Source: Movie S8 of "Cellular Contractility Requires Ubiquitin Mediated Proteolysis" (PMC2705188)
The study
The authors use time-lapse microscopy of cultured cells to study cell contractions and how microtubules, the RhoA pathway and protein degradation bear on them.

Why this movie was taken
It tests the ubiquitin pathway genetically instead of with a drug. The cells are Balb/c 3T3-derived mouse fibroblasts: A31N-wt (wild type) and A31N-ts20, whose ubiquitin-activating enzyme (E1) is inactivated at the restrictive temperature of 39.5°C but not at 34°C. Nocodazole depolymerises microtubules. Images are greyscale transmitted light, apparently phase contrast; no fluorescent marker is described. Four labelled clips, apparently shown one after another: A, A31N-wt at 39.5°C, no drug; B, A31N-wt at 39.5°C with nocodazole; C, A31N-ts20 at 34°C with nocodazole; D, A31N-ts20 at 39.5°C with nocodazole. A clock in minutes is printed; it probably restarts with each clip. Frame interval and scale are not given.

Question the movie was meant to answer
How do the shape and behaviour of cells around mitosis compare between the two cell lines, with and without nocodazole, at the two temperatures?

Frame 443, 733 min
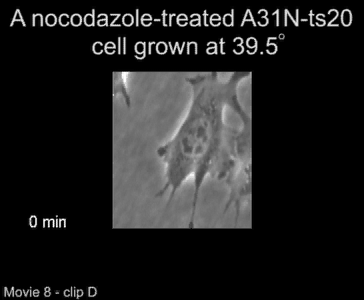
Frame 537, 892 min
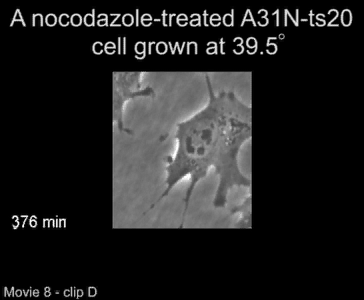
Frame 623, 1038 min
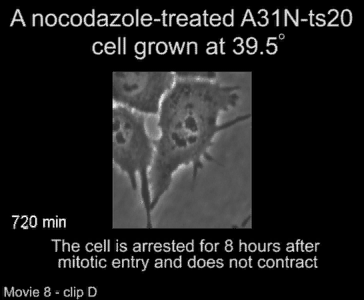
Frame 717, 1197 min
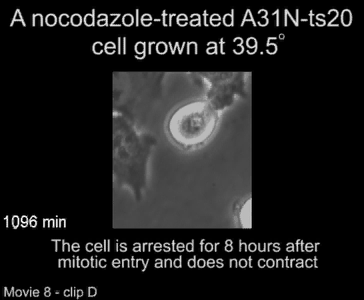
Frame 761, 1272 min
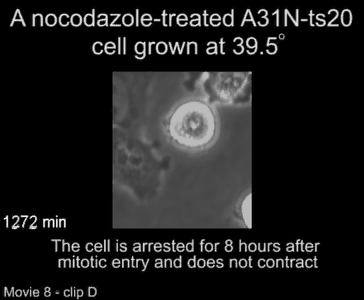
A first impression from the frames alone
A second E1-inactivated cell seems to lobe under the conditions that leave the followed cell quiet. Frames: a cell at the lower edge rounds at about 872-896 min. Lobes beside it appear and withdraw at about 896-976 min, and later only a smooth rounded edge is visible. The followed cell, in the same dish, puts out no large lobe from 880 to 1272 min. Inference: the block may depend on how far E1 has failed in each cell. Lobing may also occur only in a window after rounding and then stop. Either would weaken an all-or-none reading of the clip.

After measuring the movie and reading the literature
A neighbouring E1-mutant cell contracts after rounding
In the clip meant to show that cells lacking ubiquitin activation do not contract, one of the two rounded cells in view throws out large lobes for about two hours after rounding and then shows only a smooth edge, while the featured cell stays quiet.

Not tested: E1 activity in this cell, a mitotic marker, and the uncropped field. The movie can supply none of them, so the cause stays open.

Clip D is offered as a cell that, with its ubiquitin-activating enzyme inactive, enters mitosis in nocodazole and sits still. The featured cell does so: its trailing arms shrink over about 70 minutes and it stays round to the end. A second cell in the lower right corner differs. It pulls in its spiky edge, is bright and round by 880 minutes, and from 896 to about 1008 minutes repeatedly puts out and withdraws broad, haloed lobes, some approaching the size of a cell. They are not leftover tails, since the view clears and new lobes appear within 8 minutes. They look like the lobes of contracting cells in clips B and C. From 1040 minutes the visible edge is smooth and moves under 2 pixels per step, against 15 before. So 1 of 2 rounded cells in this field contracts. The top-right neighbour only ruffles.

Most likely this is one of the minority of cells in which the block was incomplete at rounding. The stop is less secure. The cell is cropped and nearly leaves the view at 1016-1032 minutes, and my edge measure separated known contracting from quiet cells only weakly and failed on clip B. A further finding speaks against reading quiet as enzyme failure: the cell of clip C, whose E1 works, stays round and unlobed for about 150 minutes before it starts. Its quiet comes before the lobes rather than after, but it shows that timing varies without E1 loss. Death or a passing neighbour fits poorly with a large, bright body joined to its lobes.

The paper does not describe this cell, yet leaves room for it. Its table scores 94% of 48 such cells as non-contracting, about three exceptions. Its figures show contractions that cease after proteasome inhibition and neddylation loss, the latter attributed to residual activity. Phosphorylated myosin in ts20 at 39.5°C is low but faintly present. A later paper cites work on this line about different E1 requirements of different substrates.

What is left as new is small: the timed course of one exception beside a quiet cell. If they share a dish, it lobed after at least 13 hours at 39.5°C, beyond the 8 hours called sufficient. This weakens a strict all-or-none reading of the clip, not the paper's statistical claim. Full fields scored for lobing against time since rounding, with ubiquitin-conjugate staining, would decide.

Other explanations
1. Variable lobing periods unrelated to E1 level (about 25%). For: the E1-active clip C cell has a quiet round period of about 150 min. Against: its quiet precedes the lobes, whereas here it follows; the 2 E1-competent cells followed (B, C) lobe for about 3 h or longer once started and are not seen to return to lasting quiet roundness (supplied sheets). Two cells do not exclude it.
2. Cell still lobing on its hidden side, or a different cell after 1032 min (about 30% together). The crop and near-absence at 1016-1032 allow it. It removes the stop, not the lobing.
3. Revertant or contaminating E1-competent cell (about 10%). Against: an apparently quiet round end state. Not excluded.
4. Dying, blebbing cell (about 7%). For: late granular bumps. Against: lobes nearly cell-sized; a large smooth bright body for over 230 min afterwards.
5. Ruffling or floating neighbour (about 6%). For: a neighbour at the top does ruffle. Against: corner lobes are haloed, raised, joined to the rounded body.
6. Splice or display artefact (under 2%): many successive, non-repeated frames.
Rivals overlap and need not sum to one.

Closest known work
PMC2705188 (source, opened): nearest. Same: nocodazole contraction that ceases under MG132 or ts41, and about 6% non-conforming ts20 cells. Left as new: the timed course of one ts20 exception, lobing about 110 min after rounding beside a quiet cell.
PMC4013028 (opened): another Uba1 mutant; says ts20 Uba1 is unstable and cites Salvat et al. 2000 on A31N-ts20 (not opened), whose title says different substrates need different E1 levels. Same: E1 loss can be graded. Differs: no contraction or single-cell timing.
PMC10646096 (search abstract only): partial UBA1 loss is tolerated; no contraction assay.

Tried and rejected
- Virtual-crop edge measure: contaminated at first; second version gave weak separation on clip C and failed on clip B.
- Ring tracking of whole cells: overlapping edge steps between contracting and quiet clips.
- Threshold on the whole corner: useless early because uneven background fills it.
- 'An E1-competent cell lobes at once and without pause': rejected; the clip C cell is quiet for about 150 min after rounding.
- The top-right cell as a third rounded cell: ruffling, not clearly rounded.
- Searches for single-cell variation in E1-deficient mitotic contraction: no direct match.

